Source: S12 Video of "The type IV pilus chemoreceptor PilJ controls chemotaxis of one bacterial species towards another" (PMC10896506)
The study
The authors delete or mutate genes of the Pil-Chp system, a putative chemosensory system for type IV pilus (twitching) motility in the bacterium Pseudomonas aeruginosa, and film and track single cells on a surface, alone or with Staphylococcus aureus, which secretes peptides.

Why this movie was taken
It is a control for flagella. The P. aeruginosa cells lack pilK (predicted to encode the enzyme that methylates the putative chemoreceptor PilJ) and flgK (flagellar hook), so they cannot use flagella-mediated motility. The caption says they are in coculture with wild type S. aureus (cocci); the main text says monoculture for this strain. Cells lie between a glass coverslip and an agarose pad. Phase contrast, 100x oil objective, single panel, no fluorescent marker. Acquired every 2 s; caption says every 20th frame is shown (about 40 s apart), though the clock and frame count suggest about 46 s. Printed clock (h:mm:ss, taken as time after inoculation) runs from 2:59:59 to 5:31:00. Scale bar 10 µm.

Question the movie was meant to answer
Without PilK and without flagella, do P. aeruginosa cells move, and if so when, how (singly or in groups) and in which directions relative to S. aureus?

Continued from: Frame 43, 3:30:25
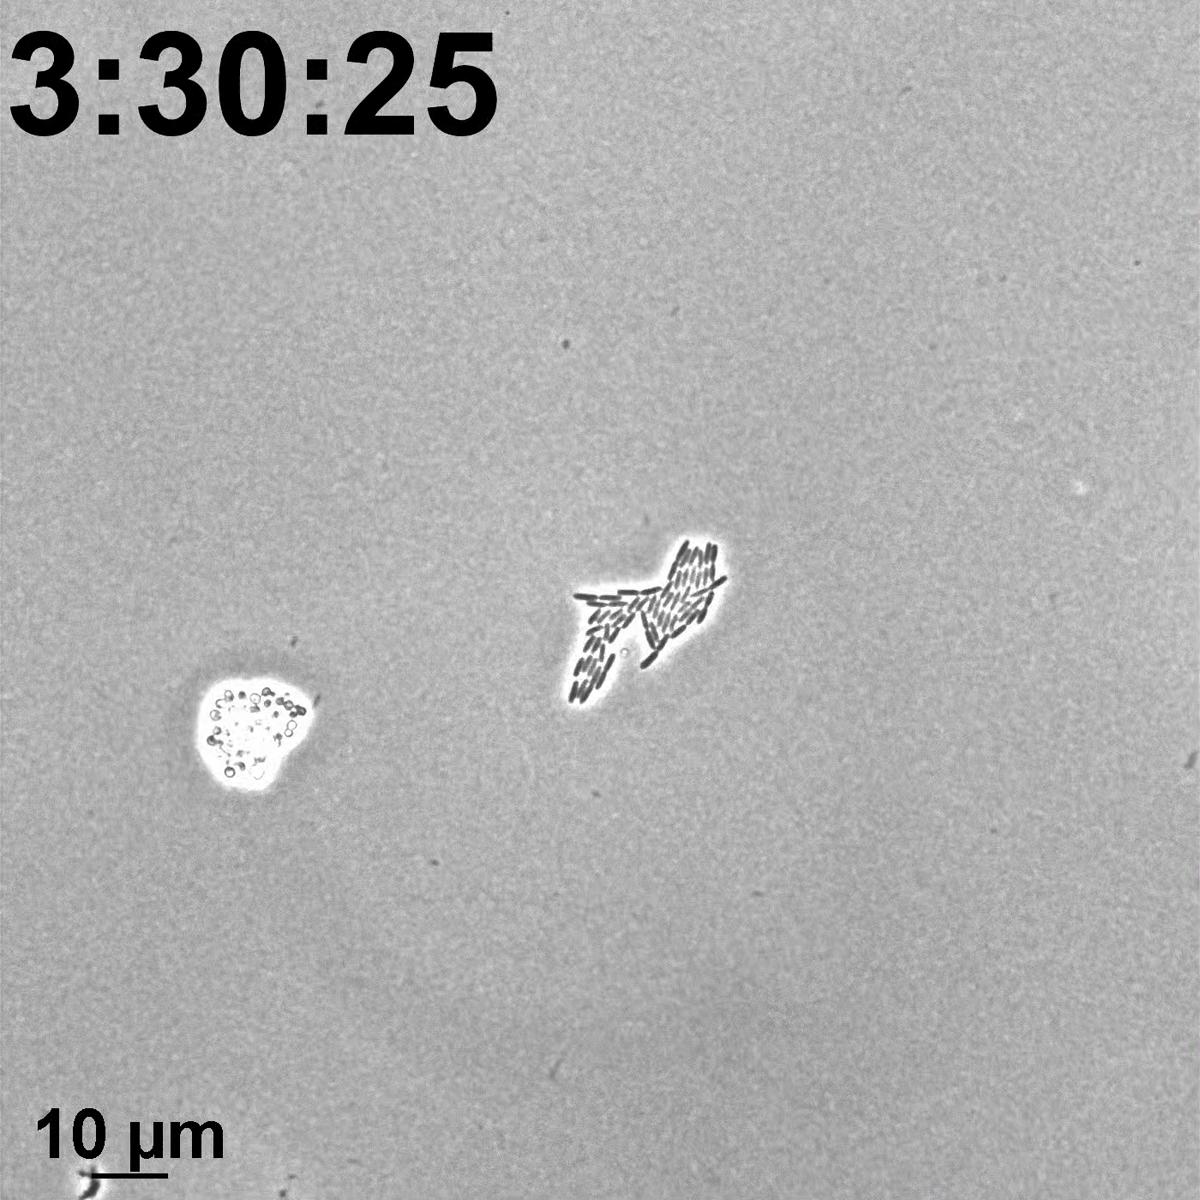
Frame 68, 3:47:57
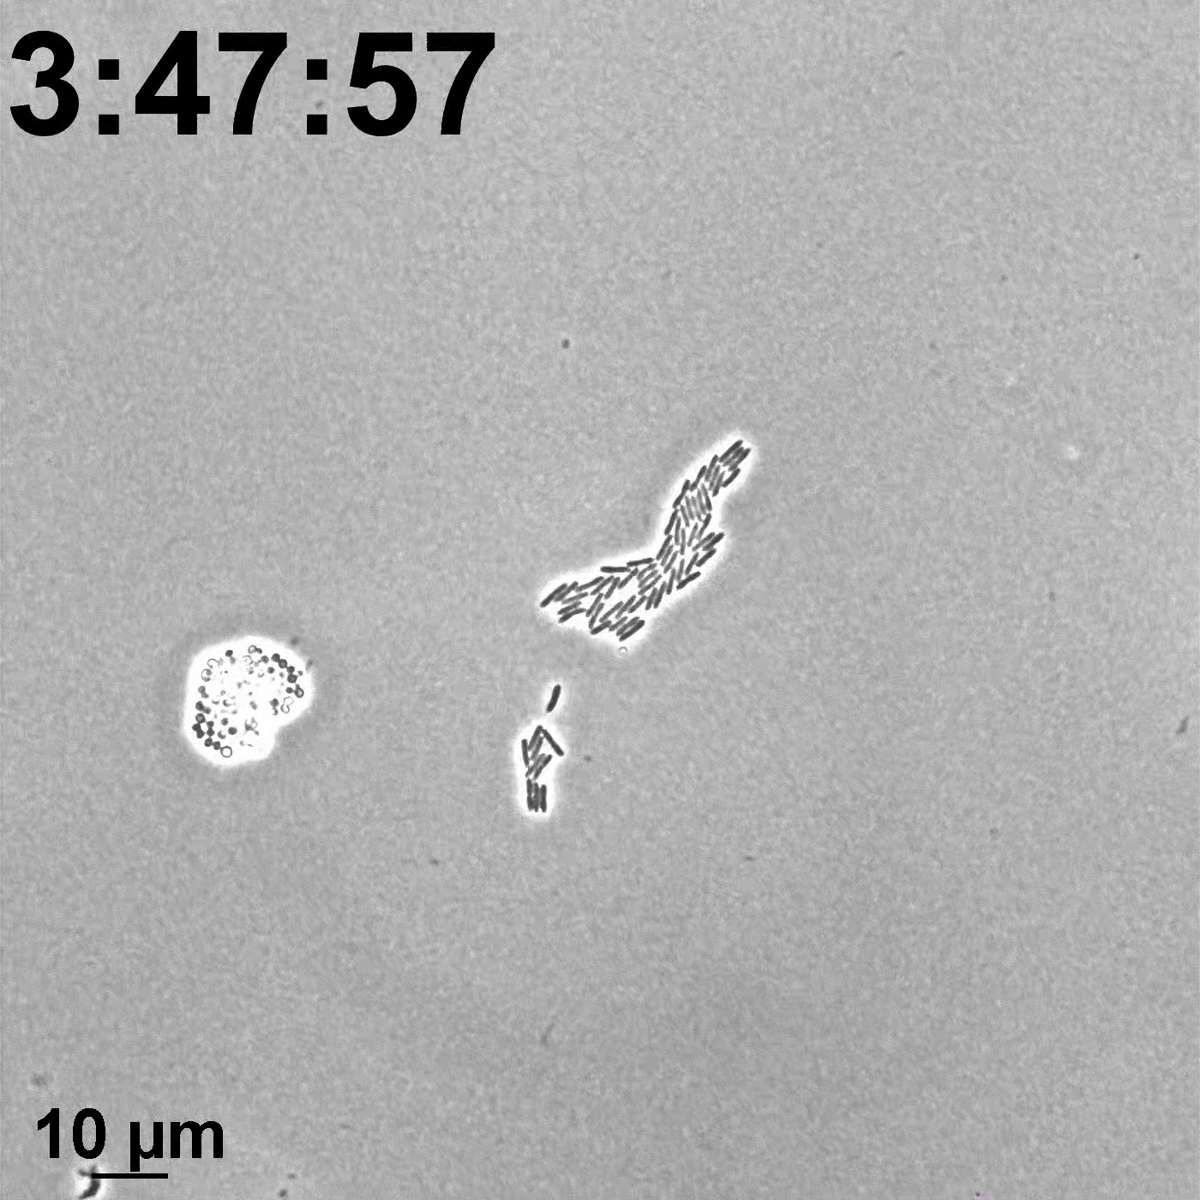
The *P. aeruginosa* arm has torn away as a raft of roughly eight to ten rods, the first group to leave the colony in this movie. The neck thins by 3:38:47, holds at 3:42:18 and is broken by 3:45:08. As it breaks, the raft's leading end bursts forward at about 5 µm per minute until 3:46:32, then slows to little more than 1. By then its rear rods have splayed and a lone rod lies in the gap, left behind by the raft.

Growth can push cells apart but cannot drive a detached raft. Drift cannot either: the cells and cocci shift together by only about 4 µm over these 17 minutes, and the raft travels against that shift. With FlgK missing, pilus retraction is the likely motor, so losing PilK does not abolish twitching. The burst suggests that pull was building against the neck before it gave way. Staying bundled suggests rods adhere, or pull on one another.

The raft passes alongside *S. aureus* instead of turning toward it, while the colony's opposite end stretches about 11 µm away from the cocci. That argues against strong attraction so far. The file at the elbow noted at 3:30 was absorbed, so it did not start this exit. *S. aureus* keeps growing in place.

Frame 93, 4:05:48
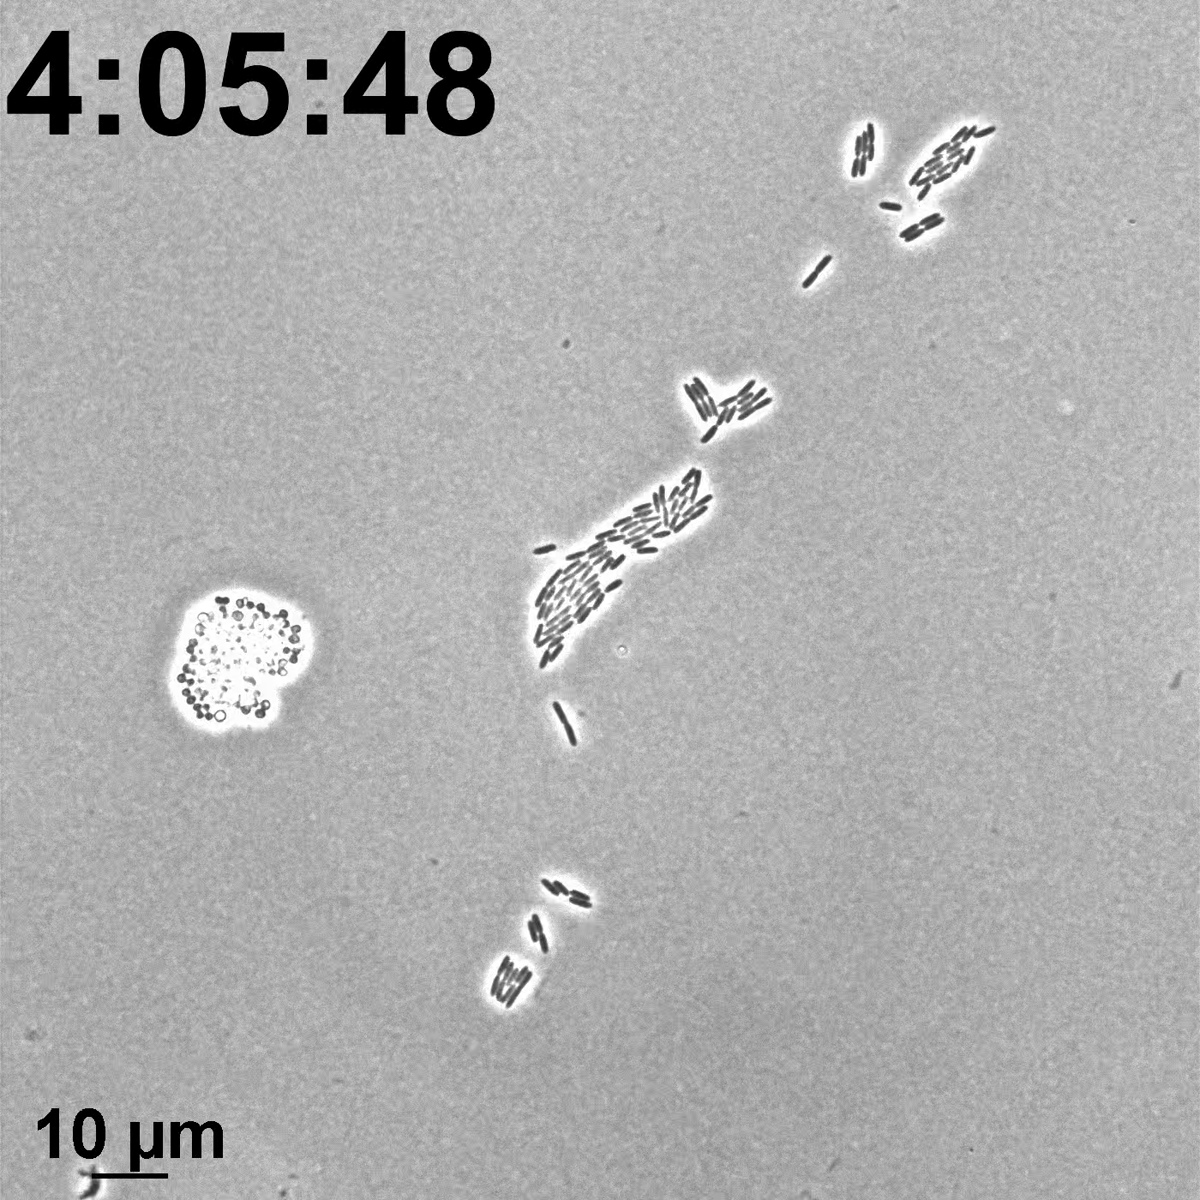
A second escape has begun, and *P. aeruginosa* is now leaving at both ends in groups. The long arm facing away from *S. aureus* thins to a few linking rods by 3:53:38, and its front raft is free by 3:55:03, leaving a V-shaped group behind. Its front advances at about 5 µm per minute, then slows and moves irregularly from about 3:58, while the first raft runs at about 3 µm per minute and nearly parks after 3:57.

Two rafts travelling in opposite directions need their own motors, which strengthens the case for pili. Both shed rods, and the stranded singles and V-shaped group barely travel; they and *S. aureus* shift together by about 5 µm of sample drift, far less than either raft moves. Joint pulling may sustain movement that lone cells cannot, or the shed cells may have few active pili. The lone rod in the gap was left behind; the colony later reached it.

Both rafts end farther from *S. aureus*, so attraction remains unsupported.

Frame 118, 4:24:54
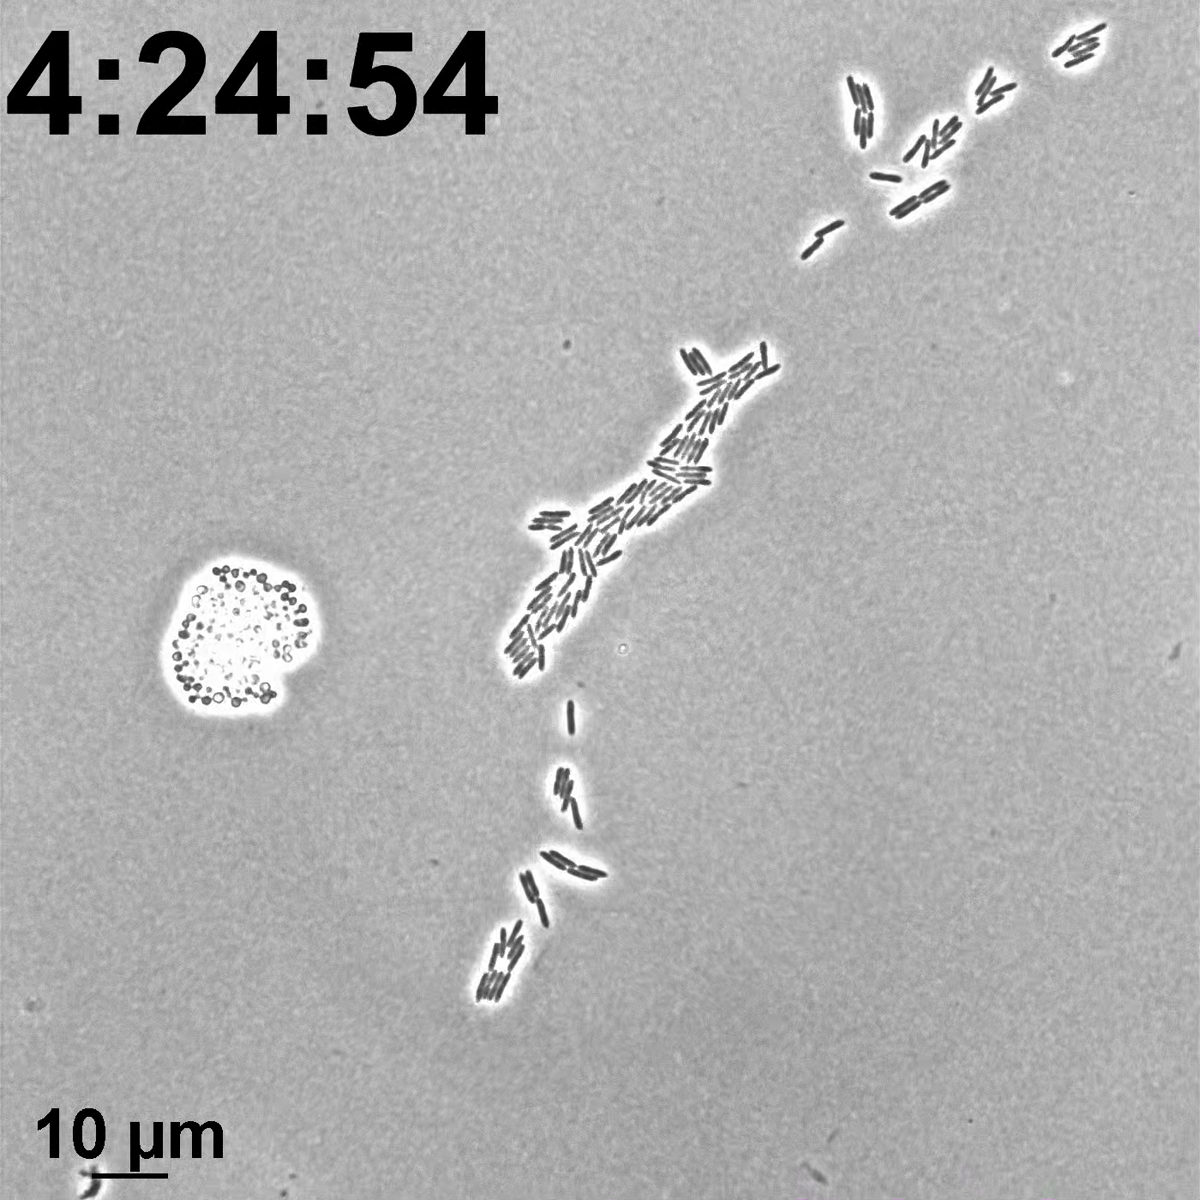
*P. aeruginosa* keeps dispersing in small groups, by pause and restart. The raft leading away from *S. aureus* idles until about 4:14, then stretches, parts in two by 4:18:56 and splits again by 4:21:54. Its front half-dozen rods advance at about 1.5–2 µm per minute and leave two clumps trailing. Pili at the leading edge probably out-pull the contacts holding the raft together. The restart shows that an earlier halt did not mean lost motility.

At the colony's other end, a pair of tip rods is off by 4:13:48, and by 4:16:43 about three tip rods have joined the stranded rod and its daughter. This clump moves about 9 µm by 4:21:54, down the first raft's route, perhaps along material left there, and drops a single rod on the way. So a rod stranded for half an hour travels again once others join it, which fits joint pulling. The first raft mostly grows, creeping only slightly. Other stranded singles lengthen or divide but barely travel, so they are alive though not twitching far.

The main colony bridges to the V-shaped group and absorbs it. Its near lobe comes a few micrometres closer to *S. aureus*, but growth and spreading could explain this, and no group turns toward the cocci.

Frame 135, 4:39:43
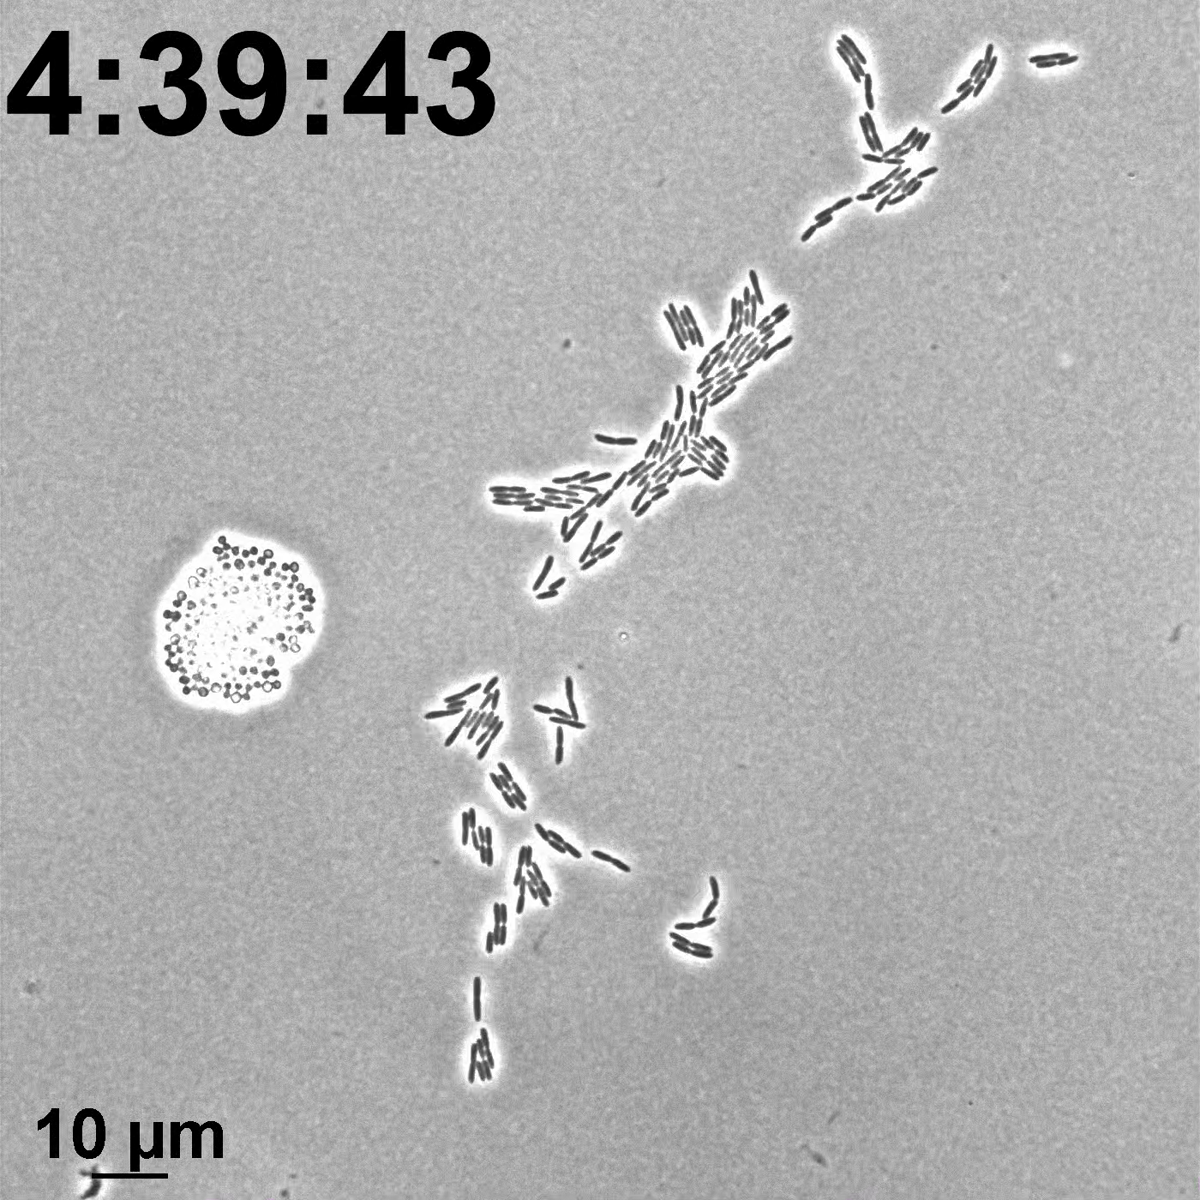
The *P. aeruginosa* colony loses its lobe nearest *S. aureus* as a third escaping raft. The lobe thins and stretches by 4:27:54 and is free by 4:28:39, its front advancing at about 3 µm per minute. It then stalls and fans out, and by 4:39:43 it has broken into clumps. Its rods probably pull in different directions, so cohesion fails without net travel.

Nearby, the small clump that had followed the first raft's route docks by 4:27:09 with rods which that raft shed. A group of four or five then leaves, crosses about 17 µm in roughly five minutes, away from the cocci, and stops. A few cells therefore suffice for a long run, some of them probably shed rods that had sat for half an hour, so pilus activity probably comes in bouts.

The first raft restarts after about 4:34 and splits, while the far leading group exits the field and a pair breaks from a clump behind it.

Splayed rods now reach within about 16 µm of *S. aureus*, and a colony arm extends to that side but halts by 4:30. Neither continues to the cocci, and other groups move away, so dispersal still looks undirected.

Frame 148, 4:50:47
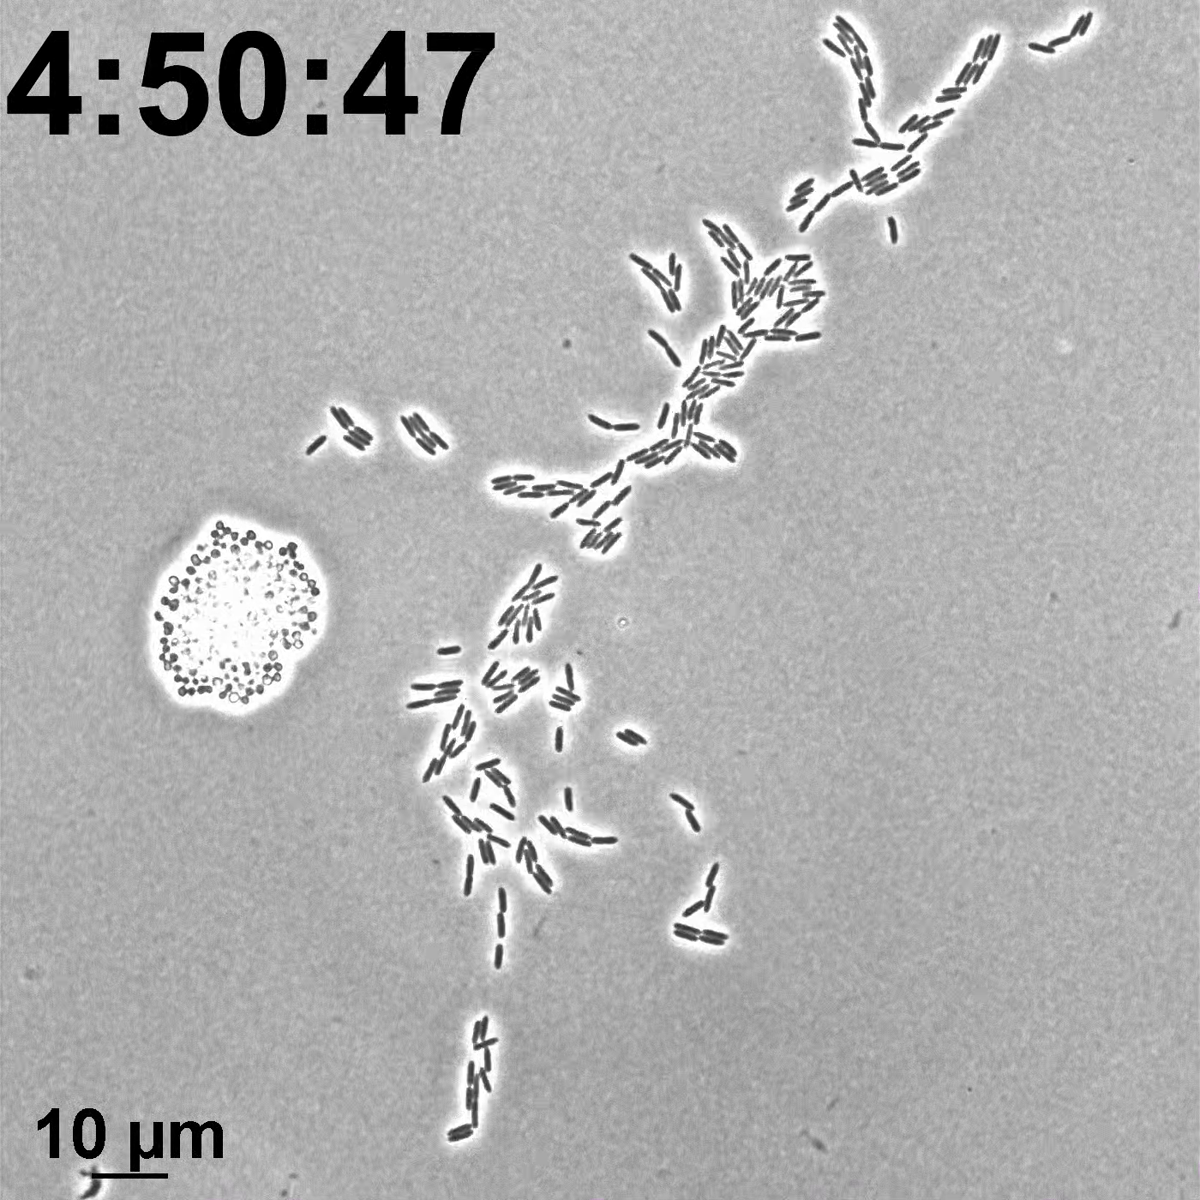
The *P. aeruginosa* arm on the *S. aureus* side tears off a raft of six or seven rods, so its halt by 4:30 was a pause. The raft's front advances at about 4–5 µm per minute until 4:43:22, then slows as two clumps separate. By 4:49 a lone rod is parting from the front clump. A second raft, of about ten rods, breaks from the colony's near end around 4:46, creeps down the third raft's route, then fans out. Pilus bouts probably drive both, with slowing and splaying where pulls diverge.

Groups are also fragmenting into singles and pairs. A short pair moves several micrometres in about 90 s, and a rod appears beside the upper clump. Very small units can therefore probably travel, though briefly.

The leading rod ends about 13 µm from *S. aureus*, yet it follows the arm's axis past the cluster. A lower chain extends about 8 µm farther away. Attraction remains unsupported.

